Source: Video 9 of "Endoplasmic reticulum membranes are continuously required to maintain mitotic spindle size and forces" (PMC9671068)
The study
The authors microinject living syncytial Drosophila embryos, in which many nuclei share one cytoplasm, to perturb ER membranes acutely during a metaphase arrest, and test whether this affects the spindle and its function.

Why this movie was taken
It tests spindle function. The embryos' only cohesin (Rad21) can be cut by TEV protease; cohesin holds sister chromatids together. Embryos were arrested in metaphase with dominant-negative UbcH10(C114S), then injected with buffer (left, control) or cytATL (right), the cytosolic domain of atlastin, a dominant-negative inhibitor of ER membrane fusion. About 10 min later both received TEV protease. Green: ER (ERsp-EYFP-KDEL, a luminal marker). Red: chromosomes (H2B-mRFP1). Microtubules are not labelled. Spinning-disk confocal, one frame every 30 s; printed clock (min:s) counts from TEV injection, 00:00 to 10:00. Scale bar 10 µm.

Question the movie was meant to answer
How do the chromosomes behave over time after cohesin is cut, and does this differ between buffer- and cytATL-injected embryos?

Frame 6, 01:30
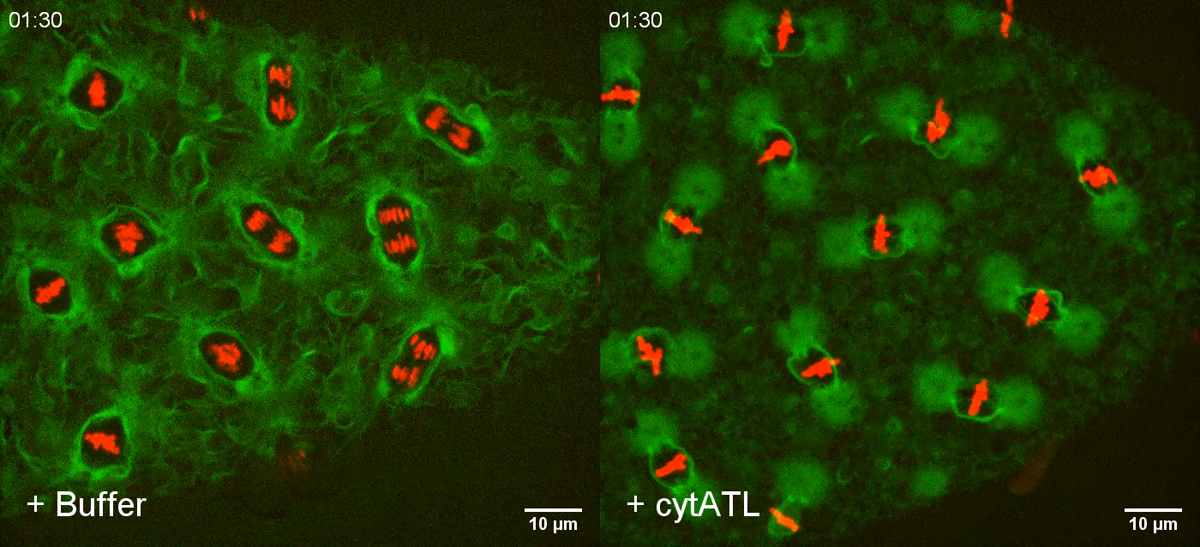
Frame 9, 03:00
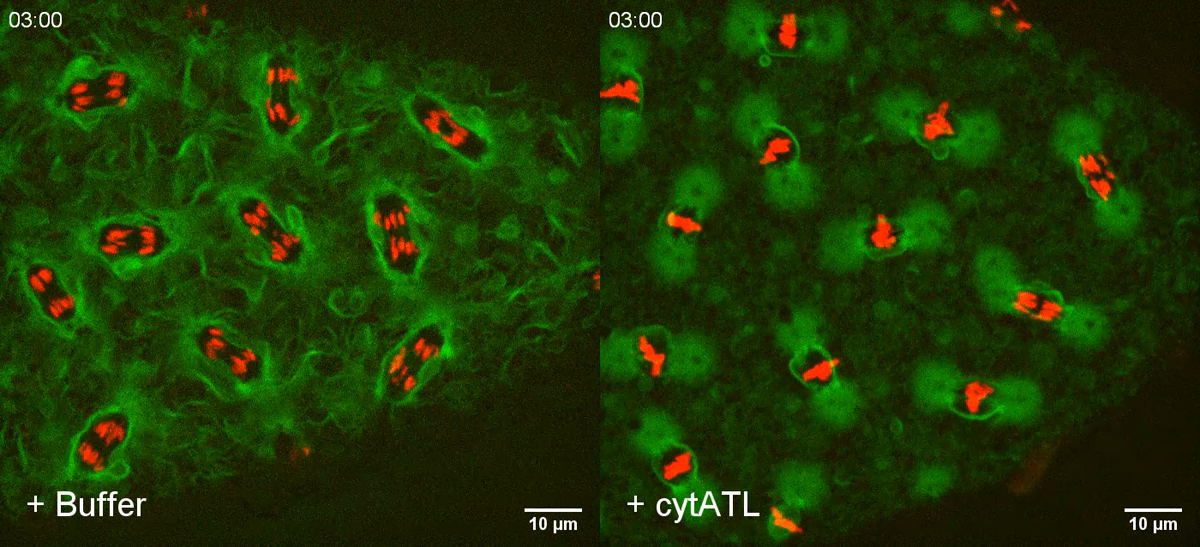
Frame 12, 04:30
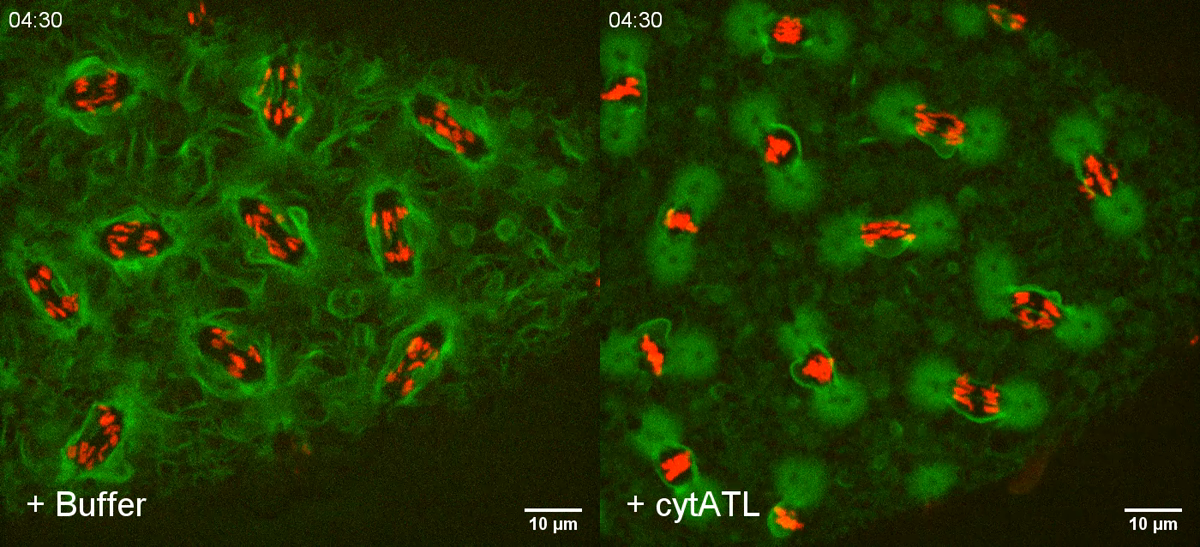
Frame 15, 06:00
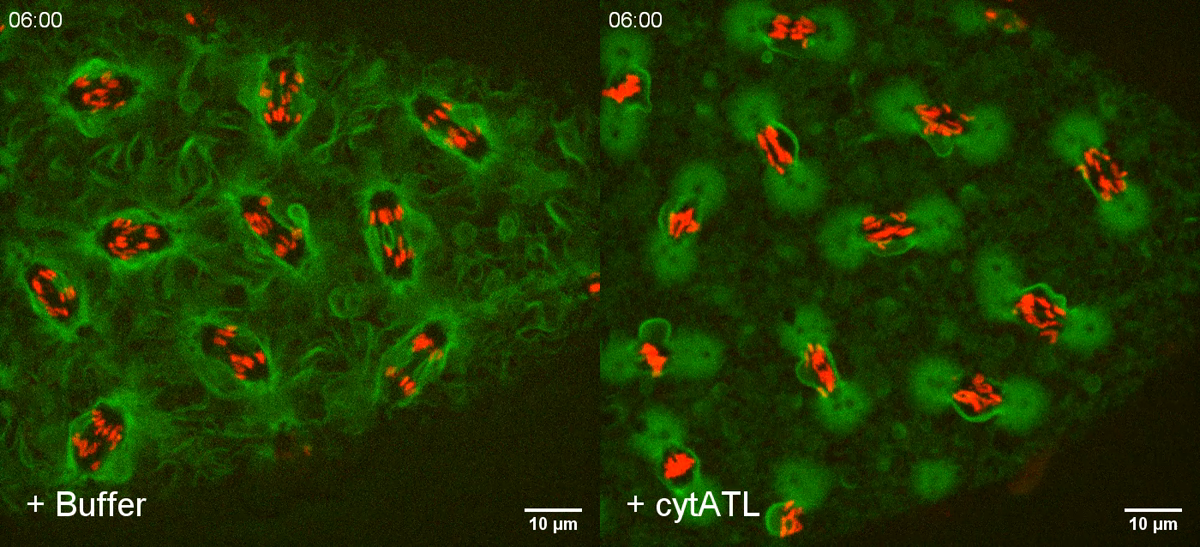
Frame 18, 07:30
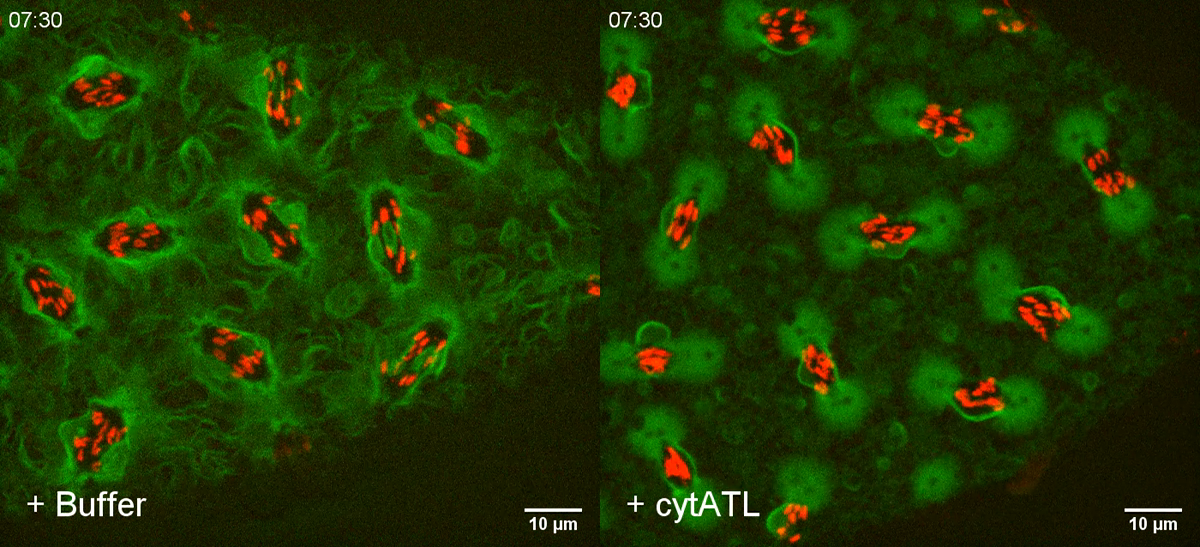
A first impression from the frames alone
ER-free spindle zone lengthens at cohesin cleavage while cytATL clouds barely part. Seen: the zone grows from about 7-8 to 10-12 µm in buffer and from about 5 to 8 µm in cytATL, timed to each nucleus's own split. In cytATL the outer cloud edges and dark centres part by only 0-2 µm, so the zone grows mostly into the clouds' inner faces. Inference: sister cohesion may resist an extending force within the spindle. With ER disrupted, the spindle can lengthen without moving its centrosomes equally, as if the spindle ends and centrosomes were loosely coupled.

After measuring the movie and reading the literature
Spindle space lengthens when sister chromatids are cut
In one control and one ER-disrupted fly embryo held in metaphase, the membrane-free space around the spindle lengthened in every nucleus measured (10 of 10 and 9 of 9) when the sister chromatids were cut apart, but whether the spindle ends outran the centrosomes could not be shown.

Two tests limit this report. No movie shows microtubules during TEV cleavage, so spindle lengthening is inferred from the ER-free space around it. And the test of loose coupling that could be run came out against a firm claim: in the ER-disrupted (cytATL) embryo the space outgrew the dark cloud centres in 6 of 9 nuclei, p=0.20.

What is seen is clear. When cohesin is cut, the space lengthens in 10 of 10 buffer nuclei, from 9.4 to 13.7 µm, and thins from 7.5 to 5.0 µm at constant section area. It is flat until each nucleus's own split and grows mostly within 90 s. In cytATL it lengthens in 9 of 9 nuclei by 2.55 µm, while dark centres part by 1.70 and outer cloud edges by 1.26 µm. Growth beats the outer edges in 9 of 9. So clouds barely part at their edges, but their centres part by up to 3.5 µm. This is one embryo per condition.

Without TEV, net lengthening above 1 µm occurred in 0 of 12, 0 of 12, 0 of 9 and 1 of 16 nuclei. The three V6 cytATL nuclei that passed a rise test were mask errors. With labelled tubulin, the space matches the spindle body well in cytATL (within 0.45 µm on average, n=11), and 18 of 21 pole peaks lie within 1 µm of an ER dip; the match is poorer in buffer (1.35 µm short, n=6). After TEV, 5 of 10 buffer spaces exceed the longest of those six tubulin spindles, so poles probably moved there.

Do chromatids simply push membrane away? The space stays 2.1-7.3 µm longer than the chromosomes in 10 of 10 buffer nuclei and keeps its length when chromatids retreat in 9 of 10. Against this, the gap narrows in 8 of 10 and length follows chromosome extent strongly in one or two of ten; b7 and three cytATL spaces shrink with their chromatids. Displacement stays possible, as does lateral ER collapse.

I favour release of a cohesion restraint on spindle length, at about 65%. The cause and the motors are untested. The source's TEV figures (Fig 5, Fig S7) show longer spaces in stills but plot only chromatids; pole detachment is plotted without TEV. Cohesion is known to keep yeast spindles short, although yeast cohesin loss alone does not advance elongation. What may be new is the acute effect in an arrested animal embryo. The founding fly TEV paper could not be read, so I claim only a new case of a known kind.

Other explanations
1. Chromatids displace membrane without spindle lengthening (about 20%). For: same timing; gap narrows in 8 of 10; strong correlation in 1-2 of 10. Against: a gap remains in 10 of 10, and length outlasts chromatid retreat in 9 of 10. The zone-chromosome gap was not measured in cytATL.
2. Lateral ER collapse squeezes the zone longer (about 10% as sole cause). For: width falls 7.5 -> 5.0 µm at constant area, ER sheets invade sides. Against: dots and clouds also part in cytATL. Cause and effect not separable.
3. Tilt into focus (<5%). Against: width would not fall at constant area. No z-stack, so not directly tested.
4. Injection or drift (<3%). Against: onset differs between nuclei (frames 5-7 buffer, 7-15 cytATL). No buffer-only third injection exists to test it.
5. Centrosomes part as much as spindle ends in cytATL: not excluded (p=0.20) and as likely as loose coupling.

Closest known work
Nearest opened: PMC3190345 (passages): budding yeast; cohesion is known to keep metaphase spindles short and also does so in S-phase arrest (1.13 vs 2.05 µm in chl1). Same principle. Left as new: acute cohesin cleavage in an arrested animal embryo, seen as lengthening and thinning of the ER-free space, in one embryo per condition.
- PMC3584997 (opened, passages): yeast; cohesion prevents elongation, yet cohesin mutants do not elongate prematurely. This cuts against cohesion as the only restraint.
- PMC9671068 (source, opened): same movie; pole detachment and short spindles, no length after TEV.
- PMC6168270 (opened, passages): same TEV/arrest fly assay; chromatid separation, no spindle length in passages read.
- PMC13405190 (opened, passages; preprint): ReepB loss shortens spindles and impairs elongation; no cohesin cleavage.
- PMC3080273 (abstract only): fly anaphase B needs a cell-cycle switch.
- Oliveira et al. 2010: not found, not read; it could already show this.

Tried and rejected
- Narrow axial band for cytATL zones: missed off-axis zones and gave little or negative change in several nuclei (c3, c8, c12); replaced by multi-row chords.
- Cloud brightness centroids: biased by the zone entering the inner face; in c4 they moved -0.3 µm. Kept as secondary.
- Chromosome extents in a check used a mask that caps extent near 12 µm; repeated with a wider mask. My earlier "2-6 µm beyond chromosomes" is corrected to 2.1-7.3 µm.
- Late buffer masks broke into pieces; areas under 35 µm² dropped.
- Generic segmentation kept only 3 buffer nuclei; seeded tracking of 10 used.
- V6 cytATL apparent risers: 3 of 3 mask leaks.
- V10 anaphase: segmentation failed, no comparison with normal anaphase.

